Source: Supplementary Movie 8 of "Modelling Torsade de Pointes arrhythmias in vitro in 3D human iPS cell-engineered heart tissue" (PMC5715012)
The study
The authors build beating 3D cardiac tissue sheets from human iPS cell-derived cardiomyocytes and mesenchymal cells, lay them on a multi-electrode array, and test how drugs that block the IKr potassium channel affect their electrical activity and contractile movement.

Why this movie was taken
It compares two sheets treated with the IKr blocker E-4031 (left 1 µM, right 2 µM), labelled "Anchoring" and "Meandering" by the authors. Top: label-free motion imaging (Motion Vector Prediction); colours map the amplitude of tissue motion (contraction and relaxation), not a fluorescent marker. No colour key is given; red is probably high and purple low. The small dot grid is probably the 8 × 8 electrode array (150 µm spacing). White circle: wave centre as marked by the authors; black line: its trace. Bottom: a representative extracellular field potential for each sheet, with a time axis in seconds (0 to about 11 s). Scale bars 1 mm. No running clock is printed, so playback speed is unsure.

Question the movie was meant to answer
Where is the wave centre over time in each sheet, and how does this relate to the shape of the field potential?

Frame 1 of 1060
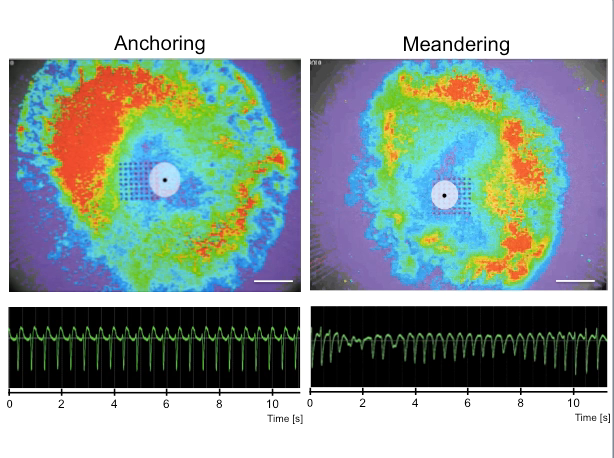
Each disc is a sheet of human iPS cell-derived cardiomyocytes mixed with mesenchymal cells, several millimetres wide. Normally, sodium and calcium currents depolarise each myocyte, gap junctions pass the excitation to its neighbours, calcium release drives contraction, and potassium currents, including IKr through hERG channels, restore rest. E-4031 blocks IKr, so repolarisation slows. In long-QT rabbit hearts, uneven recovery lets rotors drift around tissue that stays refractory longer (PMC10948600). The movie asks whether the centre of such a wave stays put or drifts, and how that shapes the field potential.

Both sheets are already moving unevenly. In the anchoring sheet, a broad strongly moving sector curves around a quiet middle, with a weaker patch on the opposite side, perhaps relaxing while the other contracts. In the meandering sheet, strong motion is broken into patches near the rim. Both marked centres lie in low-motion tissue, overlapping the electrodes, as expected of a spiral core, though one frame cannot show rotation.

The traces, drawn in full, show about 2.0 beats per second in the anchoring sheet and 2.6 in the meandering sheet. The anchoring spikes are uniform. The meandering spikes shrink and distort at about 1.2–2 s and near 3.2 s, recover partly, shrink again near 7.5 s, then deepen until about 10 s, perhaps because the core moves relative to the electrode. In simulated spirals, electrodes at the pivot record low, broad deflections and those farther out sharp ones (PMC4234245).

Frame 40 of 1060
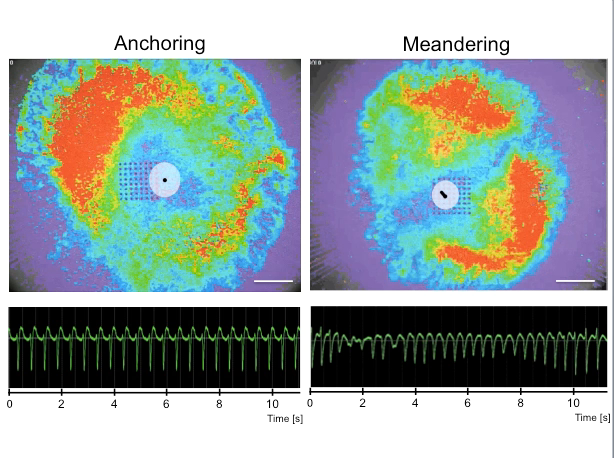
The meandering sheet has changed its pattern of contraction while the centre of its wave has hardly moved. The marked centre shifted by less than 0.05 mm. The short trace beside it reaches about 0.1 mm toward the edge of the array, too little to call drift.

Around the core, the scattered patches of motion have merged into two broad bands separated by a narrow quiet gap, and the rim patches on the opposite side have faded. Amplitude counts contraction and relaxation alike, so one band is probably tissue shortening and the other tissue lengthening behind it, with the gap near peak contraction. That fits a wave circling a quiet core, though two maps cannot give its direction. The authors' Supplementary Movie 7 follows this same sheet under 2 µM E-4031 and labels its wave counterclockwise.

The anchoring map has not advanced since the start, so it gives no evidence yet about a pinned core.

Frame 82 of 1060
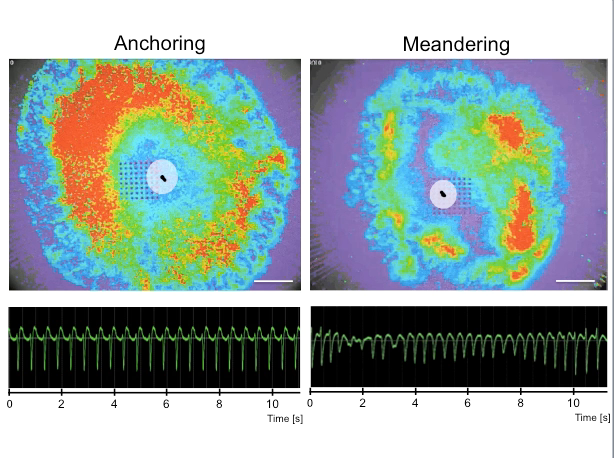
The contraction wave in the meandering sheet has probably advanced around its core. A low-motion line now crosses the core and reaches toward the rim on opposite sides, roughly at right angles to the earlier gap. One arm is probably tissue at peak shortening and the other tissue at rest between beats, since both are momentarily still, with shortening and lengthening myocytes on either side. This supports re-entry, although a quarter turn either way would fit. The marked core shifted by only about 0.05 mm and its trace did not lengthen, so sustained drift is not shown.

The anchoring sheet has moved too: its strong sector spread in both directions along its arc, and the opposite patch strengthened, while its core moved only about 0.1 mm within the quiet middle. The maps of both sheets advance in steps with still intervals between them. So far, the two cores have wandered similarly little.

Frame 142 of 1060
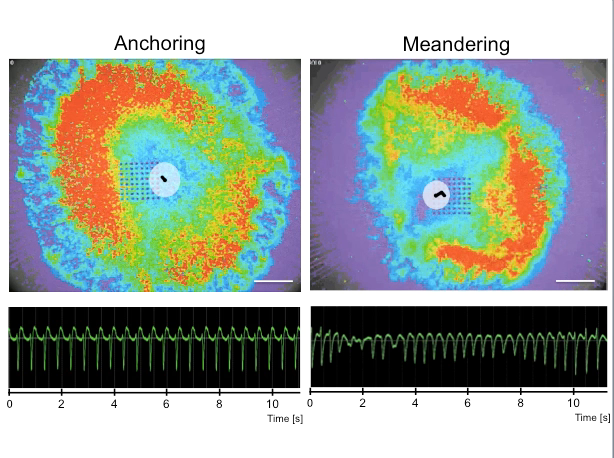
The wave centre in the meandering sheet has made its first clear move, about one electrode spacing (0.15–0.2 mm) toward the weakly moving rim. Its trace now bends sharply. Probably the wave tip pivots at a new site when myocytes ahead of it are still refractory under IKr block.

The motion field reorganised with it: the quiet line through the core is gone, and strongly moving tissue forms a broad C around the core, open on the side toward which the core shifted. Its outline resembles the two-band pattern of frame 40 more than the map just before it. Alternate maps looking alike would fit opposite halves of one beat, since shortening and lengthening give the same amplitude.

The anchoring core moved about 0.1 mm, and its strong sector stayed in nearly the same place while its edges shifted. A sector fixed in position does not by itself show a turning wave; some of that tissue may simply move more at every phase. The difference in core stability is beginning to show.

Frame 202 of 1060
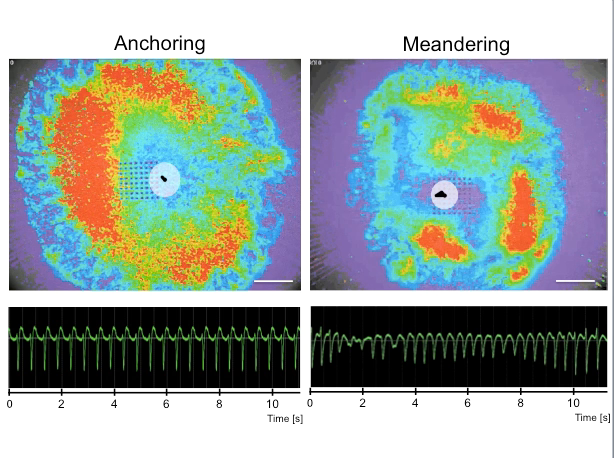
The wave centre in the meandering sheet has doubled back about 0.2 mm (1.5 electrode spacings) to the spot where it began, so its trace closes into a small triangle. So far the core is wandering in a tight loop and not drifting away. Probably the wave tip is deflected by refractory myocytes, then turns back as that tissue recovers.

The strong C has split into separate patches, while low-motion tissue has widened across the array. This need not mean weaker contraction, because neighbouring maps catch different moments of a beat. This map recurs in Supplementary Movie 7 of the same sheet, about 3.6 s after the stretch of field potential printed here ends there. The distorted early spikes therefore cannot be assigned to this loop.

The anchoring core did not visibly move. Its strong sector kept its place, while the weaker opposite side faded and motion strengthened along the adjoining arc.

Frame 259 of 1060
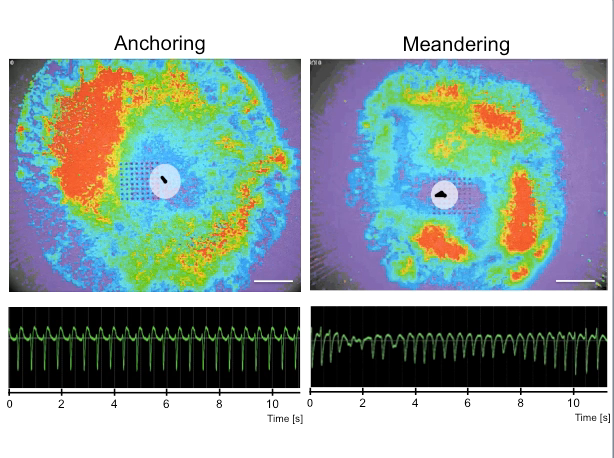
The anchored wave is still turning around nearly the same place, while the tissue around it moves in a different pattern. The core shifted by less than 0.1 mm (under one electrode spacing), only slightly lengthening its short trace, whereas the strongly contracting sector drew back from both ends of its arc. Motion weakened along the adjoining arc and strengthened at the opposite rim, leaving two roughly opposed regions around a wider quiet centre. This pattern resembles the one in the first frame, four maps earlier. The sheet therefore appears to be passing through the phases of a cycle and returning, as myocytes would while an excitation wave keeps circling one pivot. The recurrence does not by itself give the wave's direction. Uniform field-potential spikes would fit such a steady core, whose distance from the electrodes hardly changes.

The meandering sheet's map and core did not change, so its wandering has no new evidence here. Its map simply advances at a different moment from the anchoring one. Both sheets advance about every 60 frames although they beat at different rates, so the steps cannot be one per beat in both.

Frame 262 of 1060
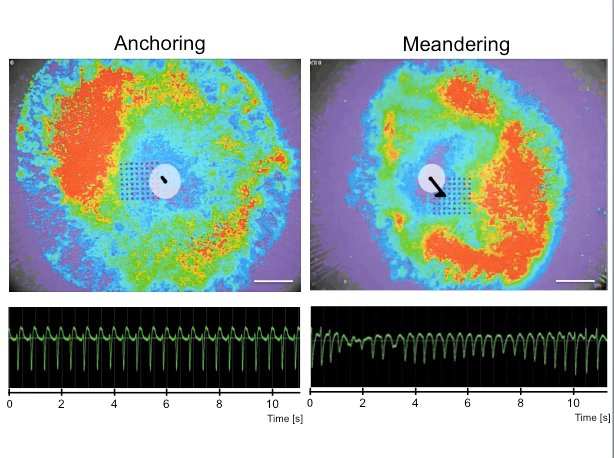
The wave centre in the meandering sheet has broken out of its small loop, jumping about four electrode spacings (0.55 mm) in one map step to just beyond a corner of the array. My frame 202 reading of a core confined to a tight loop no longer holds. In Supplementary Movie 7 of this sheet, the same two maps lie 0.1 s apart, about a quarter of a beat. The tip therefore moved within a single turn. Probably it met tissue still refractory under IKr block and had to travel farther before it could turn; the wavefront could also have broken and re-formed, since one step does not show the path.

The quiet core moved with it, and the separate strong patches on the opposite side merged into a broad crescent that reaches the far electrodes. Some of this change is probably just the next phase of the beat.

With the core off the array, most electrodes would be expected to meet a more complete passing wave, but the printed trace comes from a different stretch of recording and cannot test that here. The anchoring core did not move.

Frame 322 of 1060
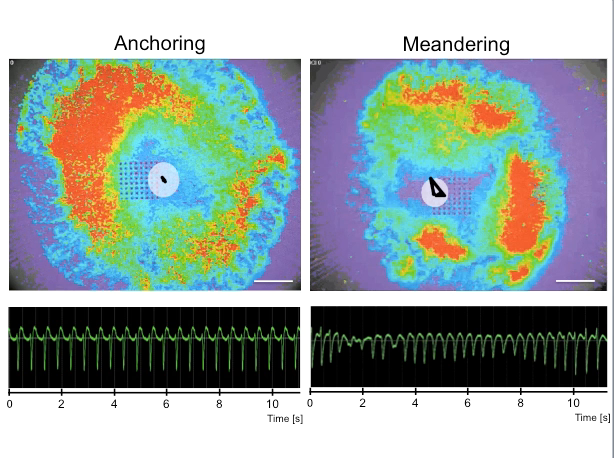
The meandering wave centre has swung back onto the edge of the array, about 0.4 mm (nearly three electrode spacings) in one step, and now sits close to a site it occupied before its jump. Its trace closes into a larger triangle, so the core is looping with changing step length and not drifting steadily outward. This map follows the last by about 0.1 s in Supplementary Movie 7, so jump and return together took about half a beat. Probably the tip is circulating around a ragged, shifting block and not moving to a new home with each beat.

The low-motion tissue followed, widening into a band across most of the electrodes, while the strong crescent split and narrowed and motion strengthened along the neighbouring rim. The pattern is close to that of frame 202, two maps earlier, as expected if it is the opposite half of the cycle from the crescent, with shortening and lengthening looking alike.

The anchoring core moved less than 0.1 mm, even as its strong sector spread both ways along its arc.

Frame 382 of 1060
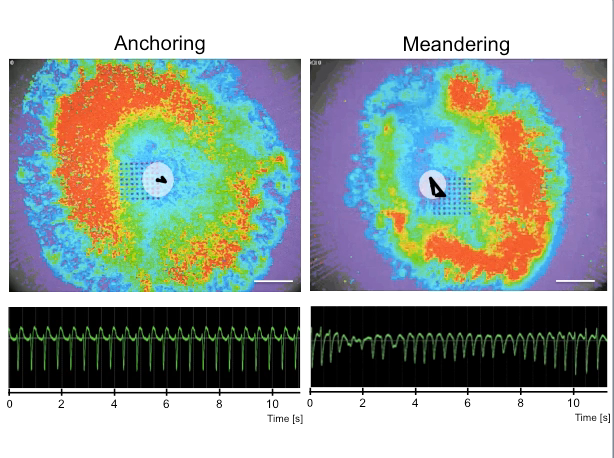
The wave centre in the meandering sheet is retracing its path, having moved about 0.2 mm (nearly 1.5 electrode spacings) back toward the corner it jumped to earlier. Its trace gained no new arm, so the wave tip is reusing a patch of tissue, probably because regional differences in recovery under IKr block favour the same turning sites.

The strong patches join into a broad crescent again and motion returns across the electrodes, much as at frame 262, two maps earlier. The split pattern lay between them. Successive maps here are about 0.1 s apart and a beat lasts about 0.4 s, so crescent and split patterns are probably opposite halves of the beat. That explains the alternation at least as well as core position does.

The anchoring core shifted about one electrode spacing (0.1–0.15 mm) toward the array, putting a small hook in its trace. "Anchored" therefore means confined to a small area, not motionless, while its strong sector kept its general place.

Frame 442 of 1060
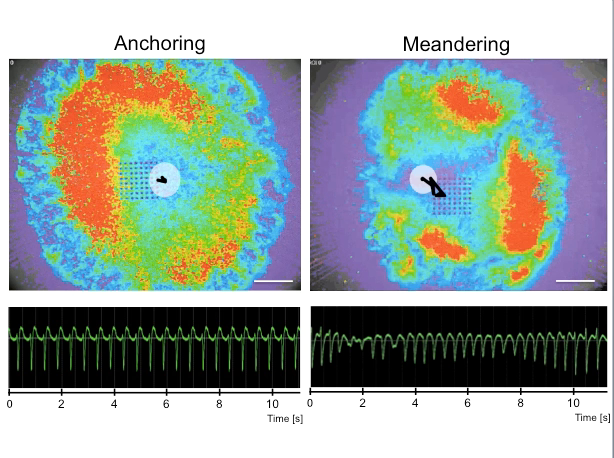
The wave centre in the meandering sheet has broken into new tissue. It moved about 0.3 mm (two electrode spacings) beyond the array edge and added a new arm to its trace. The wave tip is no longer just reusing its old triangle, probably because recovery under IKr block keeps shifting around it, opening a different turning site.

The crescent broke into separate patches as the core left, and low-motion tissue widened across the electrodes, closely repeating frame 322, two maps earlier. The core is in a different place this time, so the split pattern follows the phase of the beat more than the core's distance from the array. Local motion is also an imperfect guide to the electrical wave: in other human iPS cell-derived sheets, contraction does not always start in the order of electrical excitation (PMC7511828).

The anchoring core stepped back by about 0.2 mm, just over one electrode spacing, away from the array. Its main sector held its place while the opposite rim weakened, so its wandering remains confined.

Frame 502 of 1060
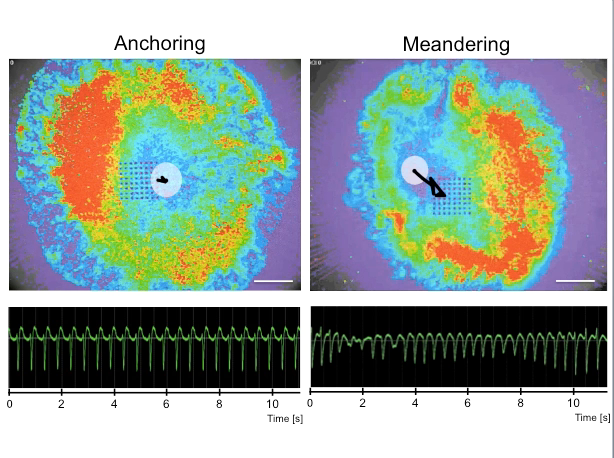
The meandering wave now seems to be drifting outward as well as looping. Its centre moved another 0.3 mm or so (about two electrode spacings) in nearly the same direction as its last step, and sits roughly 0.6 mm outside the array. At frame 322 I described looping without steady outward drift; two aligned steps now suggest a drifting phase, though together they span less than one beat. In other excitable tissue, spiral tips can drift along gradients in recovery or excitability, so uneven IKr block or uneven cell mixing could steer this one, though neither is visible here.

The quiet tissue followed the core, and the separate strong patches joined into a long crescent along the far rim, restoring motion at the far electrodes. This crescent has now appeared in every second map since frame 262, so it is better read as one half of the beat than as a result of the core's position.

The anchoring core moved less than 0.1 mm, even as its strong sector shrank along one end of its arc.

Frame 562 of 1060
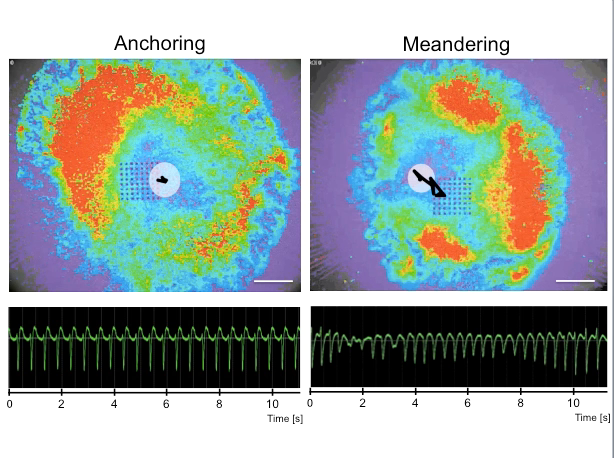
The meandering wave has reversed its outward drift: its centre turned back about 0.25 mm (nearly two electrode spacings) toward the array, just beside its outward path, and now sits roughly 0.4 mm outside it. The drifting phase I proposed at frame 502 therefore lasted only two steps. Probably the wave tip met less recovered tissue farther out and turned where myocytes were excitable again.

The long crescent broke into three separate strong patches. Since frame 262, joined and broken patterns have alternated from map to map, whichever way the core moved. Several maps fall within each beat, so this is probably the shortening and lengthening of one cycle seen in turn. Mechanical alternans, in which calcium release alternates between beats, would take two beats per cycle and is not needed to explain it.

The anchoring core moved less than 0.1 mm, although its strong sector extended along one end of its arc and the opposite rim weakened. Its pattern again closely resembles frame 1, so this sheet keeps returning to the same phase.

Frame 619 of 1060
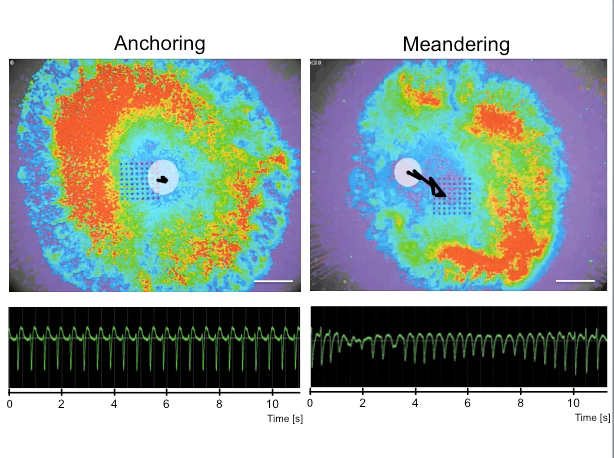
The meandering wave has resumed its outward drift: its centre moved about 0.4 mm (2.5 electrode spacings) to roughly 0.7 mm outside the array, its farthest position so far. The turn back I reported at frame 562 was therefore a brief backstep, not an end to the drift. Probably the tip keeps pivoting at different recovery boundaries under IKr block, with a bias toward one side of the sheet.

Strong contraction withdrew from the tissue beside the far electrodes and now forms a bent band along the far rim, with separate patches elsewhere. The neat alternation of joined and broken maps ends here. A core that moves as the wave turns would change which tissue shortens at each phase, so the cycle need not repeat exactly; the map spacing may also have changed.

The anchoring core moved about 0.1 mm. Stronger motion spread along both ends of its sector and the opposite rim, nearly enclosing a compact quiet core. The same form was seen around frames 142 and 382, as expected of a cycle around a stable pivot.

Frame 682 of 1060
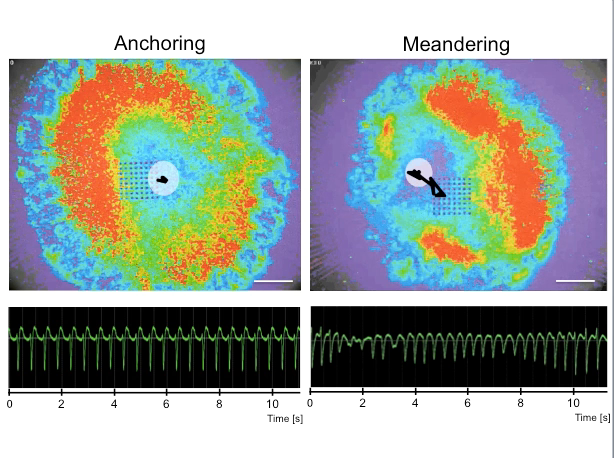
The meandering wave is now shuttling within one patch of tissue, not drifting steadily outward. Its centre turned back about 0.3 mm (two electrode spacings) to roughly 0.4 mm outside the array, close to where it sat at frame 562. The renewed drift I described at frame 619 was therefore another single step. Since frame 502 the core has swung between about 0.4 and 0.7 mm from the array, so it may be settling on a new, loose pivot region, where myocytes recover at times that let the tip turn.

Strong contraction rejoined into a broad crescent beside the far electrodes, with smaller patches on other sides of the quiet core. A similar core position at frame 562 came with broken patches. Core position alone therefore does not set the pattern; the moment within the beat probably matters as much.

The anchoring core did not visibly move, while motion strengthened in part of the opposite rim.

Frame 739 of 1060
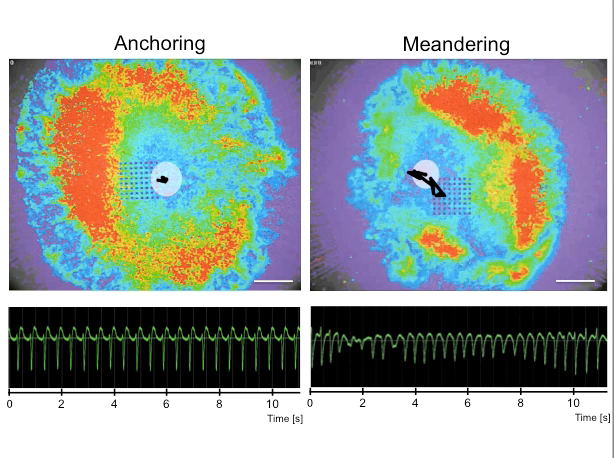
The meandering wave's pivot is still loose, because its centre has taken a second step back toward the array. It moved about 0.2 mm (just over one electrode spacing) and added a short arm to its trace, which leaves it roughly 0.3 mm outside the array. The 0.4–0.7 mm range I gave at frame 682 was therefore too narrow. Probably the wave tip still turns wherever myocytes have just recovered under IKr block, and that boundary keeps shifting, even within a beat.

The broad crescent split in two and the patches on other sides mostly weakened, so less tissue is moving strongly at this moment. A weaker phase of the same beat would look like this, so it does not show a loss of force.

The anchoring core moved less than 0.1 mm, although its sector thinned at one shoulder and one flank weakened as the band below it strengthened. The map closely repeats the one at frame 202, so motion is again redistributing around a steady pivot as its cycle proceeds.

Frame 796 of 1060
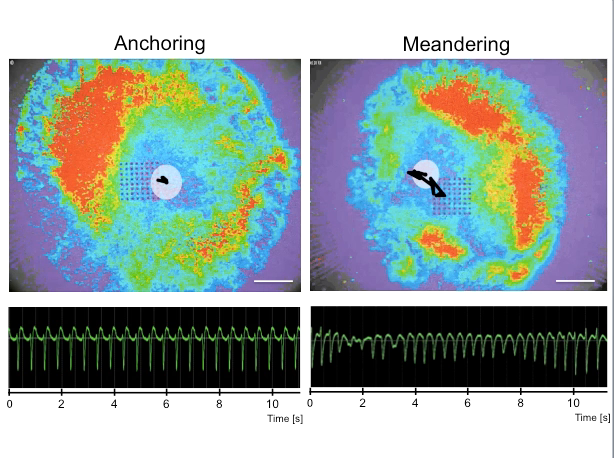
The anchored wave keeps its pivot while the motion around it becomes thinner and lopsided. Its centre shifted only about half an electrode spacing (less than 0.1 mm), yet the strong sector beside the array drew back from one end of its arc and the adjoining band faded. A thin arc of stronger motion joined up along the opposite rim, and quiet tissue widened around the core. The sheet has looked like this before, at frames 1, 259 and 562, each four or five maps apart. Contraction is therefore not failing; the sheet has come round again to the same phase of its cycle. A beat of about 0.5 s in the uniform trace would fit four to five maps about 0.1 s apart, though this sheet's map interval is not given. Such exact return is what a fixed electrical path would produce.

The meandering map and core did not change, so they say nothing new about the drift.

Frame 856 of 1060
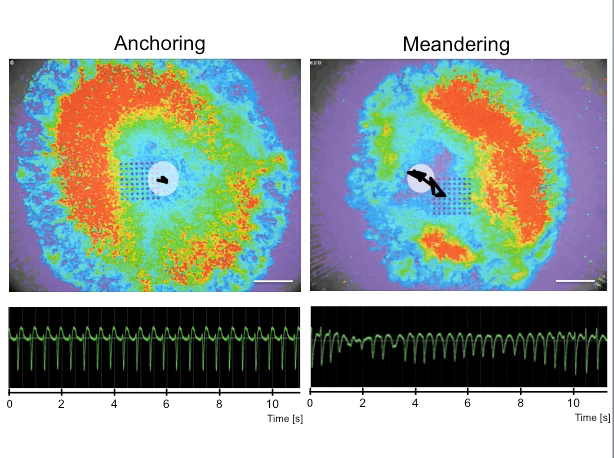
The anchored wave has moved on to the broad phase of its cycle while its pivot stays confined. The strong sector now spreads both ways along its arc into one broad C beside the array, the opposite rim strengthens and the quiet core shrinks, closely repeating frames 142 and 382. The core moved about one electrode spacing (0.1–0.15 mm) toward the array, staying within the span of its short trace. The thin, lopsided pattern of frame 796 was therefore one phase of a beat. There is no need to suppose that calcium release varied between beats.

The meandering core moved a similar distance, outward along its old path to between 0.3 and 0.4 mm from the array, so its wave tip is again reusing tissue. Its split crescent rejoined, while motion beside the core fell further. One step this size does not separate the sheets; the difference lies in how far successive steps carry the core.

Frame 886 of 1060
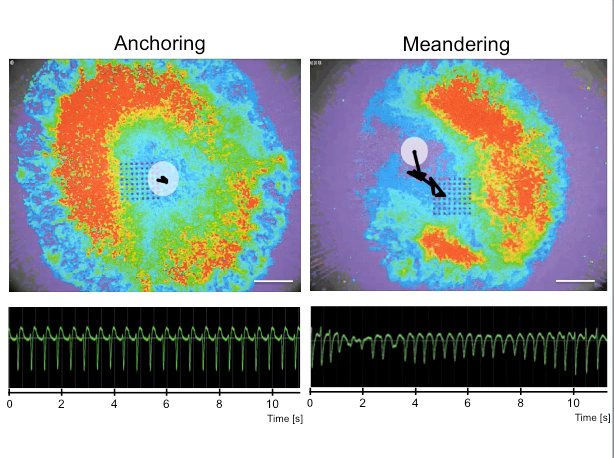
The meandering wave has escaped its loose pivot region. Its centre jumped about 0.7 mm (five electrode spacings) in one map step, its longest so far, and now sits roughly 0.9 mm from the array. The new arm leaves the old path at a steep angle, so the confined region I suggested at frame 682 did not hold. Probably the wave tip met myocytes still refractory under IKr block and travelled around them before it could turn, though re-formation of a broken wave would look the same.

The sheet now moves very little from the new core to the nearby rim, where the weaker patch vanished. Across the array, the crescent thinned and broke up along its lower half, so motion is increasingly one-sided.

A core this far away should let the wave pass the electrodes more completely. In the recording of this same sheet in Supplementary Movie 7, the spikes around this moment are mostly deep and sharp, which fits that idea. The trace printed here ends about five seconds earlier. The anchoring map and core did not change.

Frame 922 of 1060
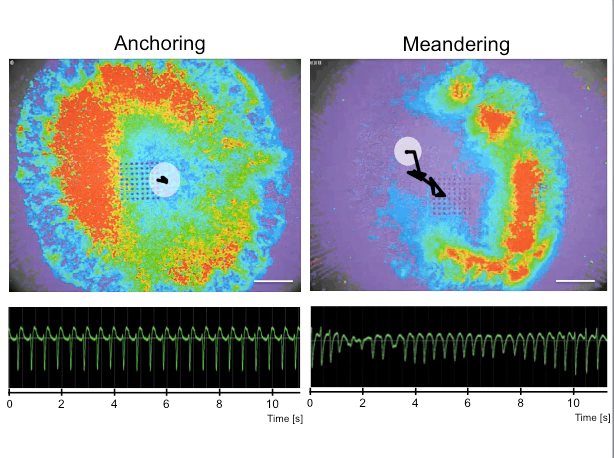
The sheet around the meandering wave has fallen nearly still, most likely because it is between two excitations. Quiet tissue now covers nearly all the array, leaving a hooked band along the far rim and two small patches. Supplementary Movie 7 of the same sheet shows this map about 0.1 s after the last one, close to a pause of about 0.55 s between spikes that normally come every 0.35–0.4 s. A delayed turn would leave more myocytes relaxed at once, so a lasting fall in force or calcium release need not be involved. The two recordings there align only to about half a second, so this link is likely but not proved.

The marked centre edged about 0.2 mm (1.5 electrode spacings) toward the nearby rim, turning sharply from its last step, and is now roughly 1 mm from the array. With so little moving tissue around it, the centre is harder to place than before.

The anchoring core moved less than 0.1 mm, while motion weakened along the rim opposite its strong sector.

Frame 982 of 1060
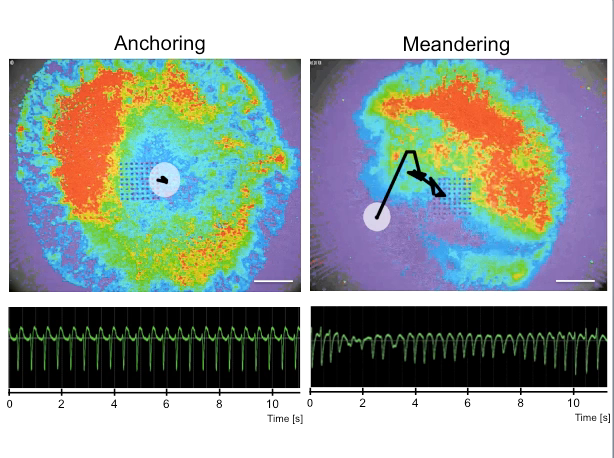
A new sweep of contraction has crossed much of the meandering sheet, and its marked centre has jumped to another side of it. The centre moved about 1.9 mm (roughly 13 electrode spacings) in one map step, by far its longest, and now lies about 1.5 mm from the array. Supplementary Movie 7 places these two maps 0.1 s apart, about a quarter of a normal beat. A wave turning 2.6 times a second sweeps some 3 mm along a rim 2 mm from its centre in that time, so the front itself could cover this distance. The centre may thus mark tissue the front has not yet reached after the pause, or a wavefront that broke and re-formed; slow drift is unlikely.

The tissue it left now contracts again, joining a broad crescent that reaches the upper electrodes, so the near-stillness at frame 922 was transient. Quiet tissue stretches from the new core toward the lower array.

The anchoring core did not visibly move, although its strong sector drew back at one end.

